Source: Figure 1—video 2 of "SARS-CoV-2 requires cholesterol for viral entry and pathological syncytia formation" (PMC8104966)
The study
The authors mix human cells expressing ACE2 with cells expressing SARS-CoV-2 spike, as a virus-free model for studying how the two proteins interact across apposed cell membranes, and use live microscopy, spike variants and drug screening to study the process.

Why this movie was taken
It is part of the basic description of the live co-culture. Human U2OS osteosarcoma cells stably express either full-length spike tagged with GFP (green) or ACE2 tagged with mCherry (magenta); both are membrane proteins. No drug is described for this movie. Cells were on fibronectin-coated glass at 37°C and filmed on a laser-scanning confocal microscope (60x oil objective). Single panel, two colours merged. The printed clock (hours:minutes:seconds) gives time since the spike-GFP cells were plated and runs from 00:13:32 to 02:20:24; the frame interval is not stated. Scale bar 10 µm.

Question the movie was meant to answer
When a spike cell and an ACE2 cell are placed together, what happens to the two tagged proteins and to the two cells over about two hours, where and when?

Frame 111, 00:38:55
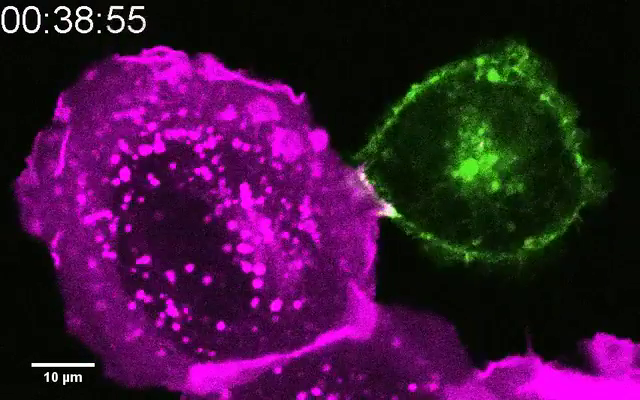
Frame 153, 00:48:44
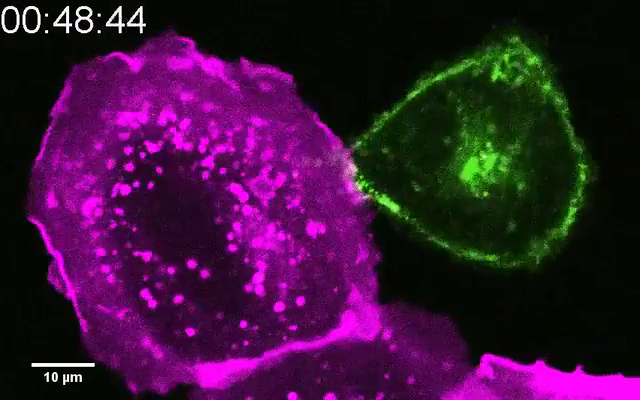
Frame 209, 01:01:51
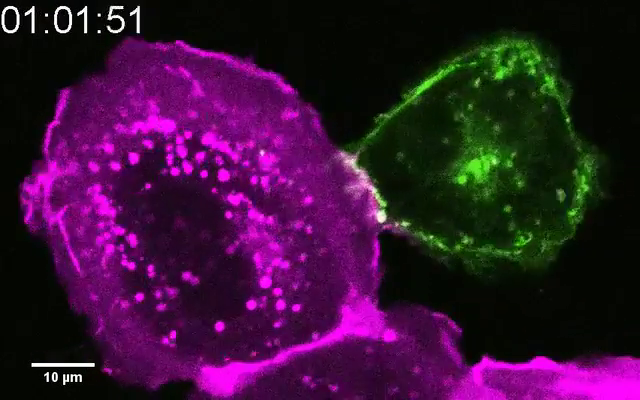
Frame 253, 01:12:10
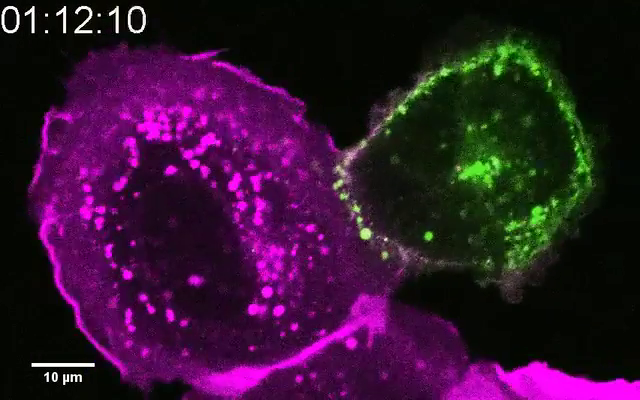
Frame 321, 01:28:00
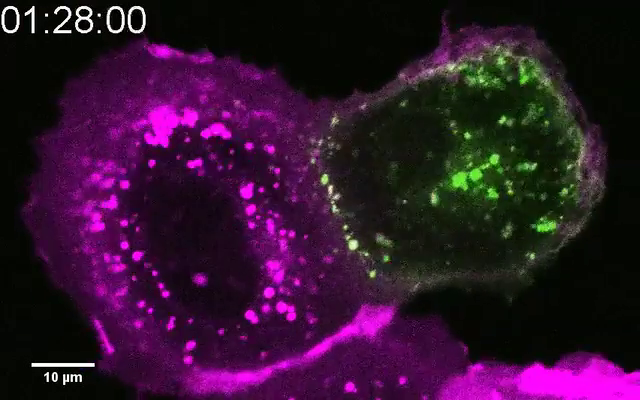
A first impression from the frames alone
Junction changes composition as ACE2 escapes: the mixed strip becomes spike-rich beads that have lost ACE2. Frames: just before receptor spreads (frames 203-218) the contact is a near-continuous strip carrying both labels strongly. By frames 249-265 it is a row of beads in which spike dominates, and ACE2 is diffuse over the spike cell. Established knowledge: ACE2 binds S1, while full-length spike inserts in the membrane through S2; S1 can be released during fusion activation. Inference: if the GFP is on the S2 side, the beads may be clustered post-fusion S2 or double-membrane remnants that have let go of receptor-bound S1. The colour shift would then be a live optical mark of S1-S2 separation, and release of trapped ACE2 could help feed the front. Simple dilution of unbound ACE2 out of the junction could give the same change.

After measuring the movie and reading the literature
Beads at the old junction predate cell fusion
In one fusing cell pair, a row of spike-rich beads was already beside the receptor-rich contact before fusion and was left behind when the receptor spread; the one large bead dimmed briefly in receptor colour and then recovered, so there is no sign that spike let go of its receptor for good.

The evidence is one contact in one movie, with one bead large enough to measure. The tests that would settle the mechanism (raw unclipped channels, separate S1 and S2 tags, z-stacks, a bleaching control) cannot be run here.

The first reader saw a mixed strip turn into spike-rich beads that had lost ACE2, and proposed that S1 had separated from S2. The change of appearance is real: a pale strip at frames 203-226, a bead chain at 249-296. GFP along the contact becomes more uneven (0.36-0.43 to 0.49-0.53), and ACE2 excess in the band peaks at 218-226 and then goes to about zero.

But the beads are not made from the strip in any simple way. In all 12 frames shown from 120 to 203, a green, ACE2-poor chain lies on the spike side of a white, ACE2-rich patch. When ACE2 spreads, the patch goes and the chain stays.

The largest bead was followed as one body from frame 160 to 340. Its blue excess is 108-120 at 160-184, 136-143 at 192-200, 111-130 at 208-240, falls to 89 at 248, and climbs to 131 at 272 and 156 at 296. So the first reader's impression at 249-265 has a basis: a dip of about 30%. It reverses, which one-way release of S1 with its receptor would not predict. Bright-spike pixels behave alike: 1.82 times the plateau at 218, 1.25 at 265, 1.87 at 296. The dip's cause is untested; focus is possible. Before fusion the bead turns whiter, but most of that is haze from the ACE2 cell.

Among 23 bead tracks the ratio fell in 5, rose in 7 and changed little in 11; some tracks are duplicates. Small beads are no paler than spike-cell vesicles before fusion, so they say nothing about ACE2. Codec blur accounts for only part of that paleness, and bead green is clipped.

Video 1, one synapse without visible fusion, shows a larger green shift (M/G 0.63 to 0.24) as its ACE2 cell fades from 110 to 30. A green shift therefore does not need fusion. Video 3 is saturated.

The authors show the bead's retraction in Fig 1F, the need for S2' but not S1/S2 cleavage, and spike deposits without ACE2 on glass. I found no analysis of bead composition. The nearest work on the proposed mechanism is biochemical S1 shedding (PMC12011290). My reading, a two-layer contact plus dilution, is about 70% likely; S1-S2 separation as the main cause is about 8%.

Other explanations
1. S1-S2 separation leaving post-fusion S2 beads (about 8% as main cause). For: construct names are written spike residues-mGFP, consistent with GFP on the S2 side (inference); ACE2-induced S1 shedding is known; ACE2 in bright-spike pixels dips at 249-265. Against: the dip reverses in the one large bead and in bright-spike pixels; beads predate fusion. The deciding test, S1 and S2 tagged separately, cannot be run; small beads are not excluded.
2. Dilution or bleaching alone (about 50% as a contributor). For: plateau falls; video 1 shifts likewise. Against: between 218 and 265 bright-spike pixels fall faster than the plateau, and later rise.
3. Fragmentation of a mixed strip (about 25% as a contributor). For: GFP variation rises. Against: the chain is visible from frame 120.
4. Focus or depth change causing the dip at 248-265 (plausible, untested in one plane).
5. Display and codec effects: real but partial; simulated dots are less pale than those observed.

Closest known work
Nearest: PMC8104966 (source, opened by passages and figures): same event, cluster retraction then fusion. Left over: the bead chain before fusion and its persistence afterwards, seen in 1 movie.
PMC10507024 (opened, passages): ACE2 clusters at spike contacts imaged in 4D through pore formation; no report of beads losing ACE2 in the passages read.
PMC12011290 (opened, passages): ACE2 binding sheds S1 from cleaved spike, little at 10 min, more later; biochemical, no junction.
PMC8406658 (opened, passages): force speeds S1/S2 detachment; biophysical.
PMC8863989 (abstract only): modelled receptor-driven exposure of the fusion core.

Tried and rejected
Withdrawn after checking: that the large bead clearly gains ACE2 before fusion (mostly haze); that bead ACE2 has no trend (it dips and recovers); that paleness of small dots is explained by the codec (the simulation explains only part).
Rejected measures: core-minus-ring and aperture ratios for small beads, which do not exceed spike-cell vesicles; row-by-row strip scan, which mixes in rows off the contact; first control vesicle, which drifted into the haze, replaced; a check ratios, as links jump.
Video 3: saturated.

